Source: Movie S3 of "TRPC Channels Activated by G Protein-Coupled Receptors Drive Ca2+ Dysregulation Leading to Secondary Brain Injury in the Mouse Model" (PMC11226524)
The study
The authors image calcium in cerebellar slices from wildtype and Trpc3 knockout mice during glutamate receptor stimulation, and separately test dendrite damage in slices and focal ischemic injury in vivo.

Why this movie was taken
It is the wildtype example for DHPG, a selective agonist of class I metabotropic glutamate receptors; a knockout slice is filmed separately. One panel: an acute 400 µm parasagittal slice from an adult mouse (6–8 weeks), confocal, room temperature. The calcium reporter GCaMP5g (brighter when calcium rises) was delivered by AAV at postnatal day 3; its signal comes from Purkinje neurons, not granule cells. The baseline just before drug was subtracted, so the display shows change from baseline; the false-colour scale is not explained (apparently black/blue low, white to red high). Labels: ML, molecular layer (Purkinje dendrites); PL, Purkinje neuron layer (somata). DHPG (100 µM) is bath-applied for 10 min; original images were 10 s apart, and file frames are repeated. Drug start and washout times within the file are not known. Scale bar 100 µm.

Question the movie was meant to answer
Does calcium signal change in the Purkinje neuron somata and dendrites during DHPG, where, and how does it vary over time?

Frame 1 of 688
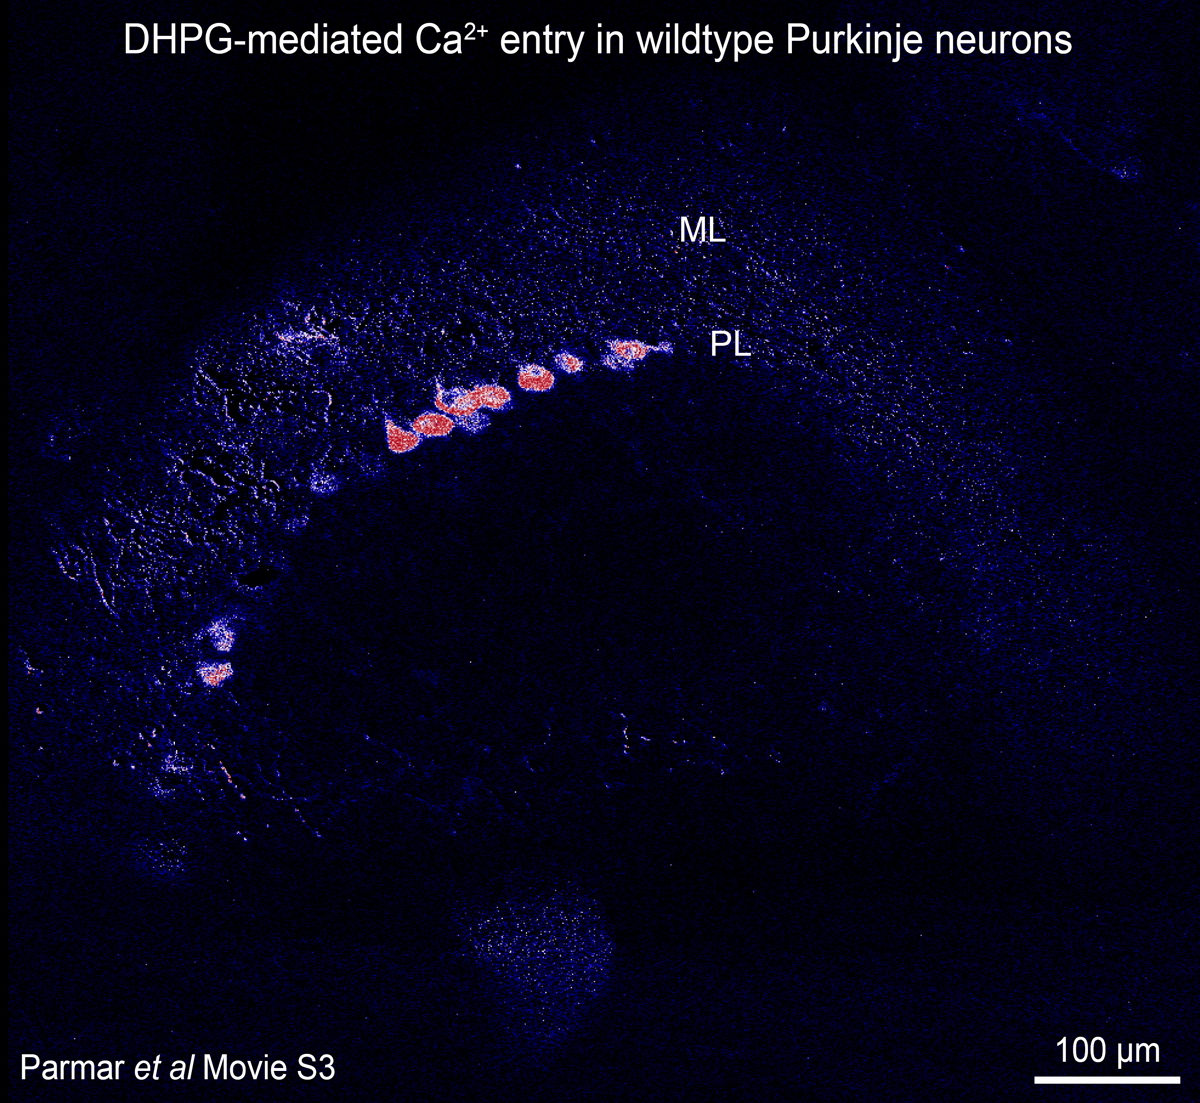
Purkinje neurons here line the edge of a cerebellar lobule, their somata in a single row (PL) and their dendrites fanned through the molecular layer (ML), where parallel and climbing fibres deliver glutamate. From other work, their main class I metabotropic receptor, mGluR1, sits around the parallel-fibre synapses on dendritic spines. Through Gq and phospholipase C it triggers IP3-driven calcium release from the ER and opens TRPC3, a cation channel that carries the slow inward current evoked by DHPG (PMC6116156) and can recruit voltage-gated calcium channels. DHPG bypasses the synapse and should engage this pathway across the whole cell. GCaMP5g reports the resulting calcium but cannot by itself separate entry from store release.

A cluster of neighbouring somata, and one of a pair further along the layer, sit well above the subtracted baseline, while other somata are only slightly raised. Because this frame carries the title and labels, it may be a still chosen from the response rather than the state before drug, so it cannot be read as the cells' starting point. Dendrites show thin, patchy signal, and the lobule's opposite limb has no distinct raised somata. The granule cell interior stays dark, apart from a few fine processes, probably Purkinje axons, as expected for Purkinje-restricted signal.

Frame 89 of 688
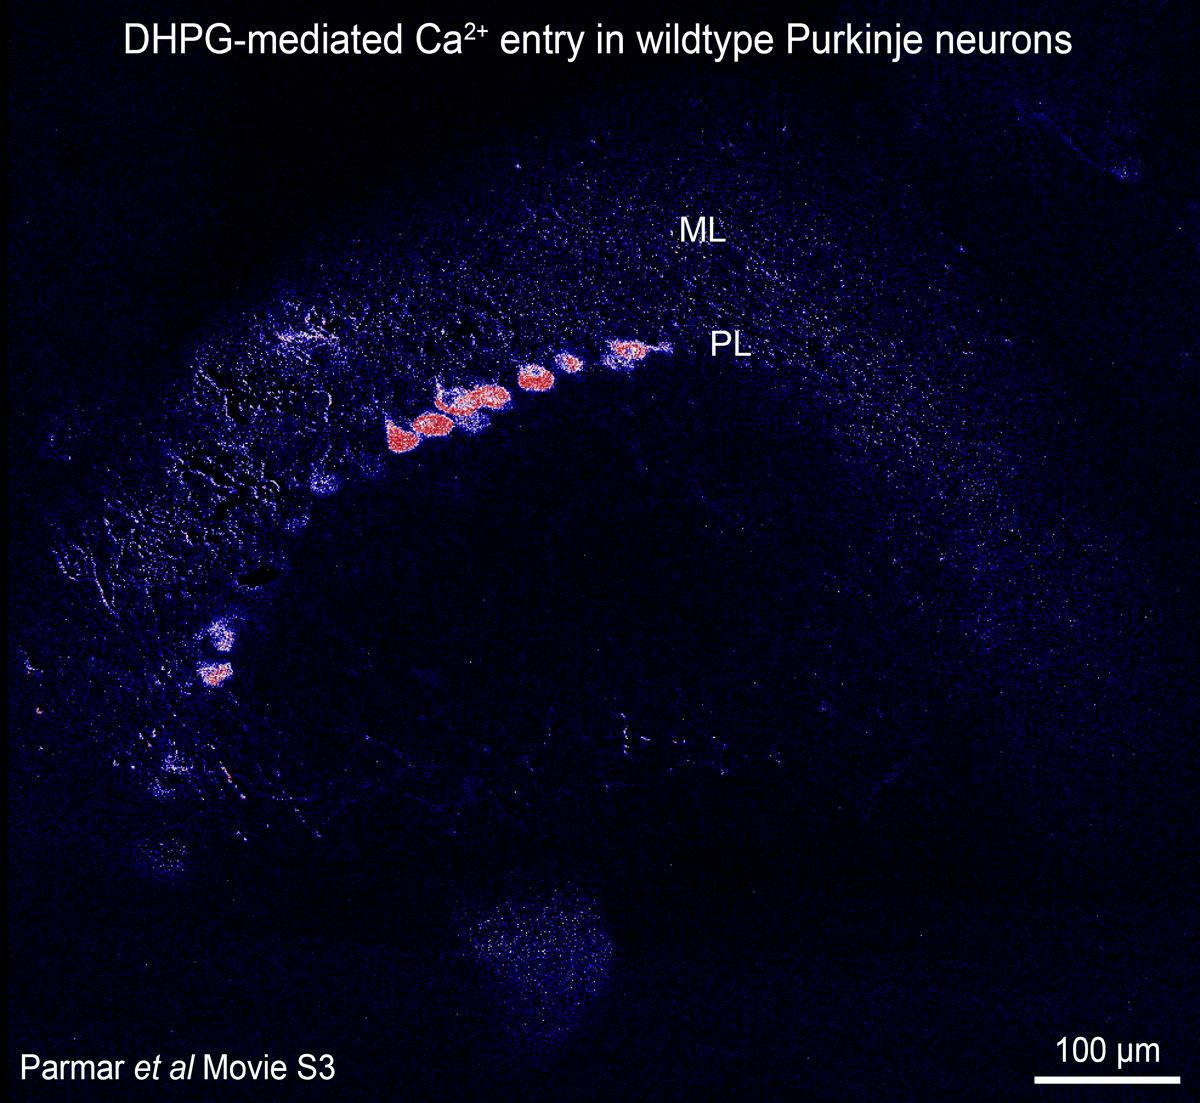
The Purkinje neurons show no calcium change over this interval: the same clustered somata and the same one of the distant pair stay raised, the weaker somata stay weak, and no rise spreads through the dendrites. Even the fine speckle over the molecular layer looks the same, and independent exposures would not reproduce it, so the file is probably holding a single original image here.

The unchanged signal is therefore not evidence that these cells sustain high calcium, nor that mGluR1 signalling has plateaued. It also cannot separate spontaneous activity or drift from an early DHPG response. A change in the somata or dendrites in a genuinely new image will be the first useful test.

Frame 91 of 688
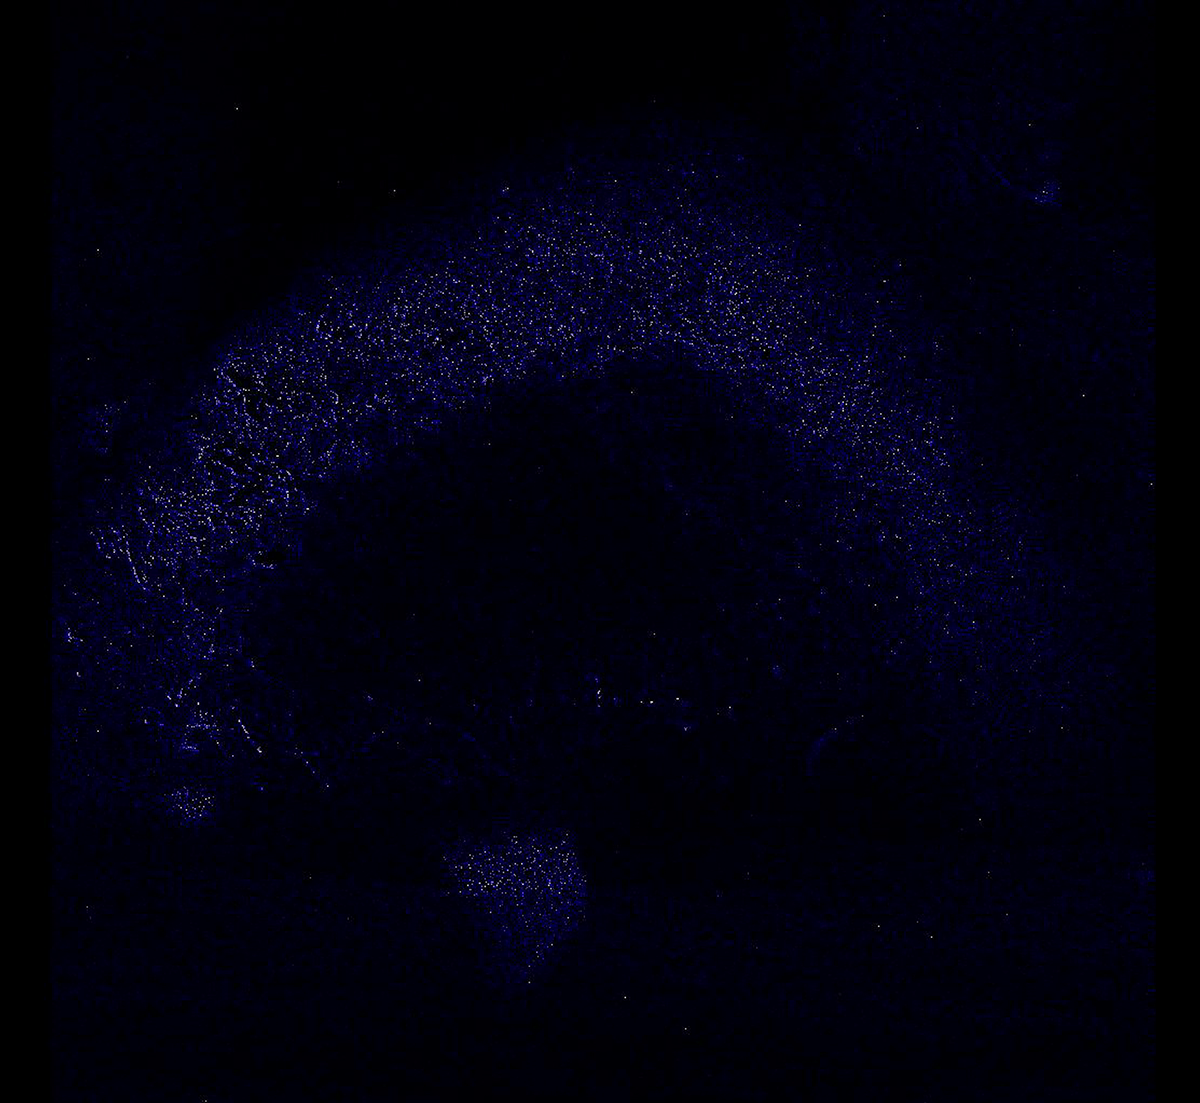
The Purkinje neurons now sit close to their calcium baseline: the somatic cluster and the distant pair do not stand out, and the molecular layer shows only scattered speckle, with no coherent rise in the dendrites. This is not a calcium fall between the two frames. The title, labels and scale bar vanish and the slice is reframed at the same instant, so the earlier frames were a title card and the recording itself starts here.

From here the file holds 60 images, ten file frames each. At one image per 10 s that is 10 min, the length of the DHPG application, and the baseline was taken just before drug. The recording therefore probably spans the application itself, with washout outside it.

The remaining speckle is probably subtraction noise, which grows with resting GCaMP5g fluorescence. Its spread through the molecular layer of both limbs suggests that dendrites there carry sensor. In the paper's glutamate movie, apparently of this same slice, several opposite-limb somata do respond, so that limb contains live, reporting cells. No mGluR1-driven response is evident yet.

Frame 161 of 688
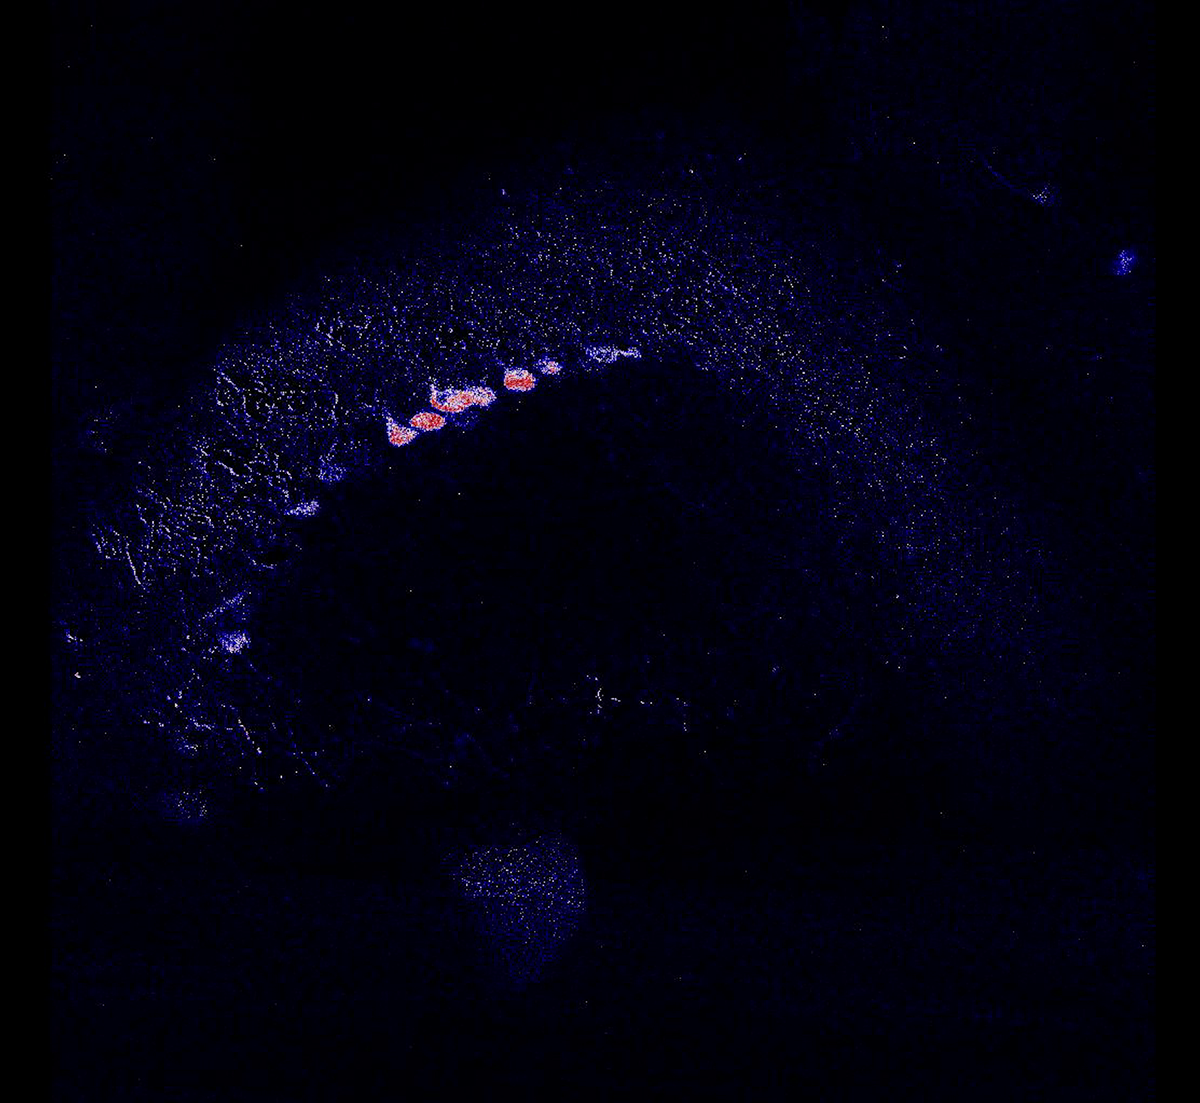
Purkinje neurons now show their first clear calcium rise, and it is largely somatic. They stay near baseline for about a minute; then a single soma in the middle of the cluster turns strong, with one weak soma further down the limb. One image (10 s) later a run of neighbouring somata is strong, while others along the same limb and one of the distant pair rise weakly. A lone soma-sized cell beyond the lobule, probably in a neighbouring folium, rises in that same image. The opposite limb stays quiet.

Onsets within about 10 s of each other in separate parts of the slice fit DHPG reaching the tissue and activating mGluR1, about a minute into what is probably the application. TRPC3 current probably depolarizes the cells and recruits voltage-gated calcium channels, with IP3-driven store release a possible contributor. Uneven drug access, sensor level or cell health could explain why only some respond.

A few somata show signal tapering toward the molecular layer, probably the base of the primary dendrite, but the wider arbor shows no coherent rise. Brief or spine-confined dendritic signals could be missed at 10 s sampling. The raised cells match the opening card, supporting its origin in the response.

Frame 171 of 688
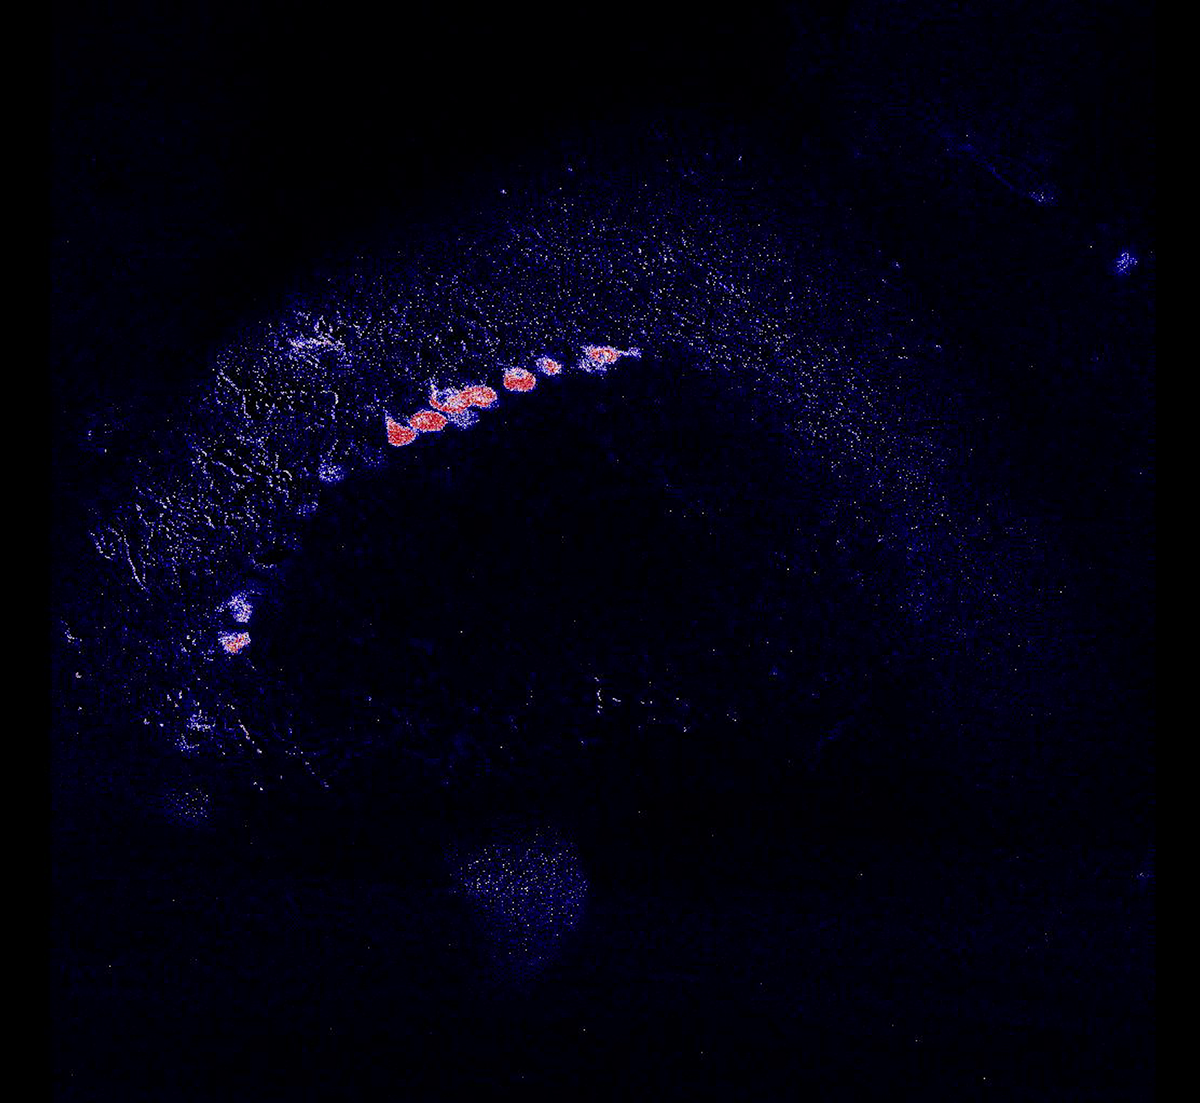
The Purkinje response is still recruiting cells, and a local dendritic rise now joins it. In one 10 s step, most of the somatic cluster strengthens, the soma at the far end of the row goes from weak to strong, and two somata further down the same limb rise, one of them barely visible before. A weakly raised soma between these groups dims, so some calcium signals may be brief, although one small drop is thin evidence. The staggered onsets suggest that each cell crosses its own threshold for regenerative calcium entry or release, depending on drug access and excitability.

In the outer molecular layer, a small patch of dendrite brightens with no visible link to a raised soma. This could be local mGluR1-driven store release or TRPC3 and voltage-gated entry in distal branches, perhaps from a cell whose soma is out of focus. Spontaneous activity is also possible. The rest of the arbor and the opposite limb show no comparable rise.

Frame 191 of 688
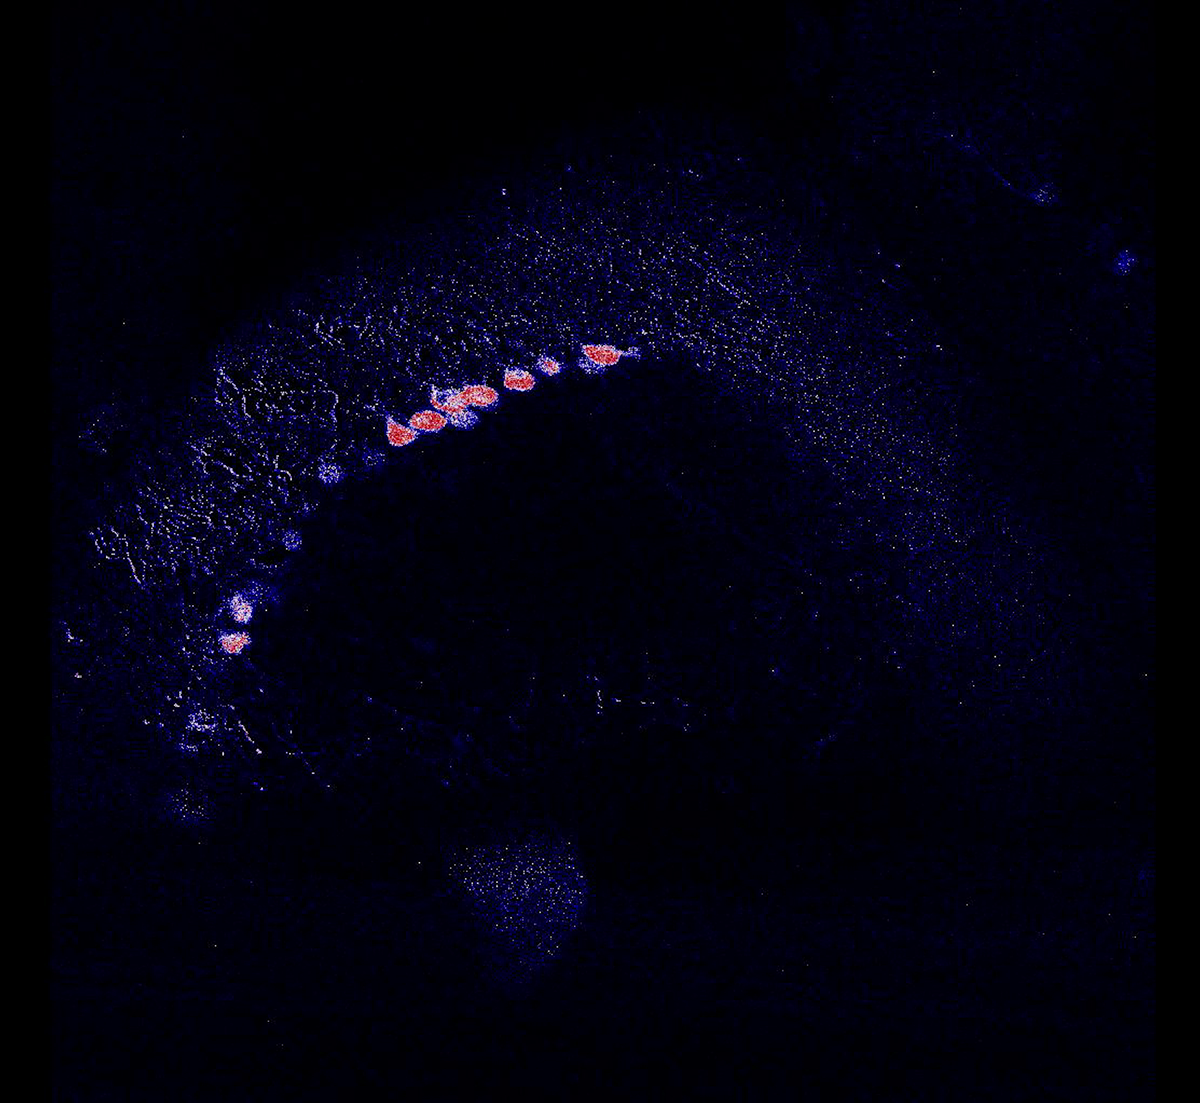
The Purkinje somata now hold their calcium rise while the dendritic event ends. The strong cluster stays high through two further images, about 20 s if each is one 10 s step, and the soma at the far end of the row strengthens further. GCaMP5g decays much faster than that, so calcium is probably being resupplied. Prolonged TRPC3 current with repetitive firing and voltage-gated entry would do this, perhaps with store release. At this sampling, rapid bursts would look like a plateau, and the brightest somata may be at the top of the display range.

The outer dendritic patch is gone by the first new image, without spreading along the arbor or toward a soma. Thin branches have much membrane for little volume, so pumps clear calcium quickly once local entry or release stops.

Recruitment continues weakly: faint somata emerge near the lower pair, one only in the last image. The opposite limb remains quiet, so the response is still mainly somatic and confined to some cells.

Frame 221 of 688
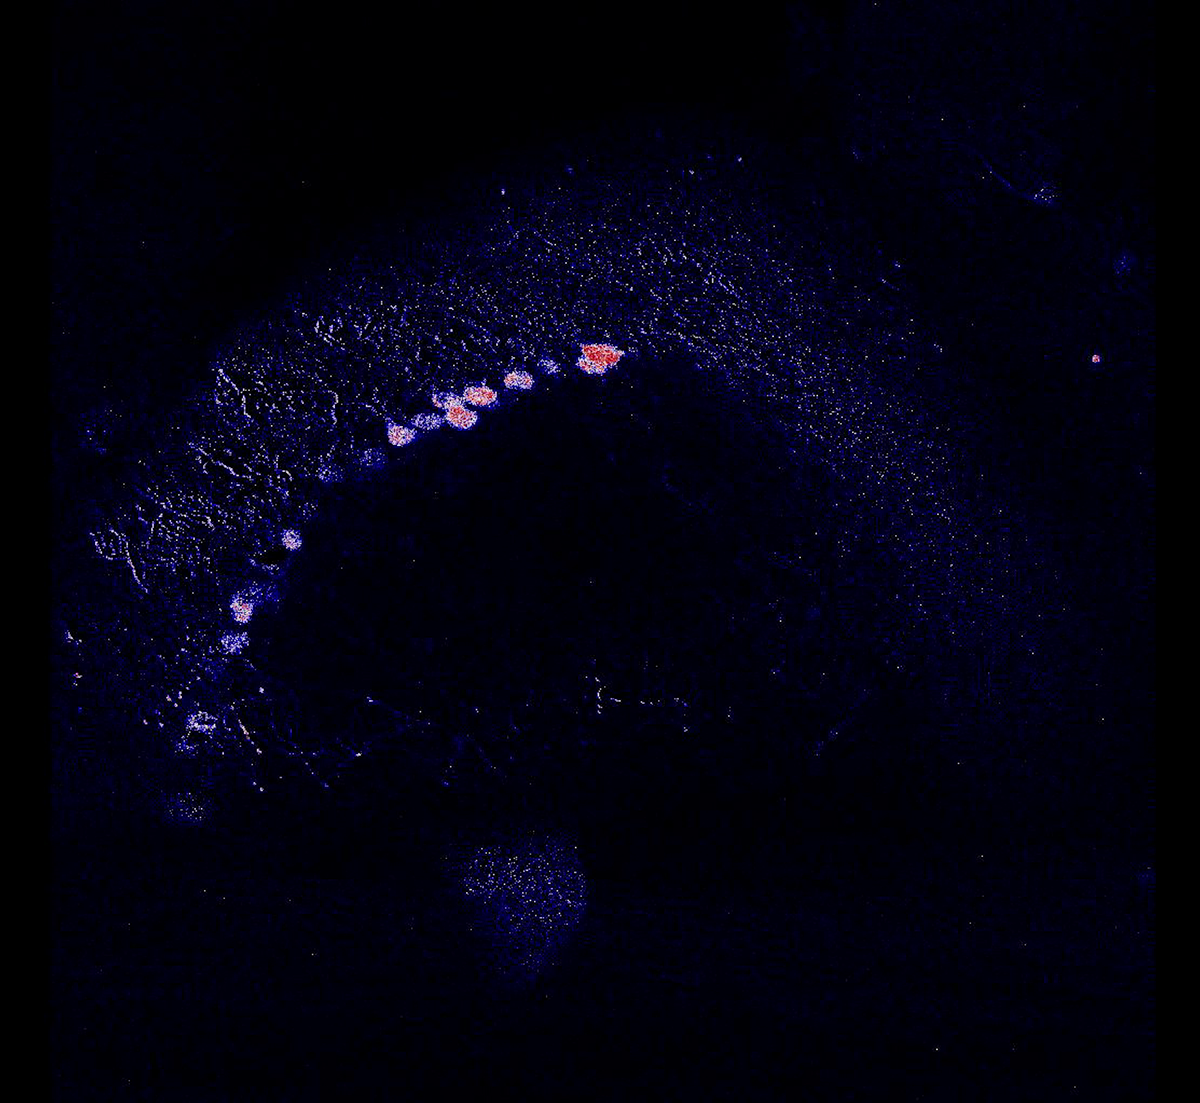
The Purkinje somata are falling out of step: the first strong responders lose calcium while neighbours are still rising. Across roughly three new images (about 30 s), most of the original cluster dims stepwise, one soma almost to its weak level, and the lower of the distant pair fades. Yet in the last image a weak soma within the cluster turns strong, and the signal at the far end of the row widens, probably as an adjoining cell joins. Another weak soma further down the limb strengthens over the interval.

Simultaneous rises and falls argue against washout or focus loss as the whole explanation. Each cell probably runs its own cycle of entry or store release, then clearance by membrane and ER pumps. Decline over tens of seconds suggests waning supply, perhaps from mGluR1 desensitization, store depletion or depolarization block of firing, rather than sensor decay.

The earlier plateau was therefore brief in most of these cells. The dendritic arbor still shows no coherent rise, and the opposite limb stays quiet.

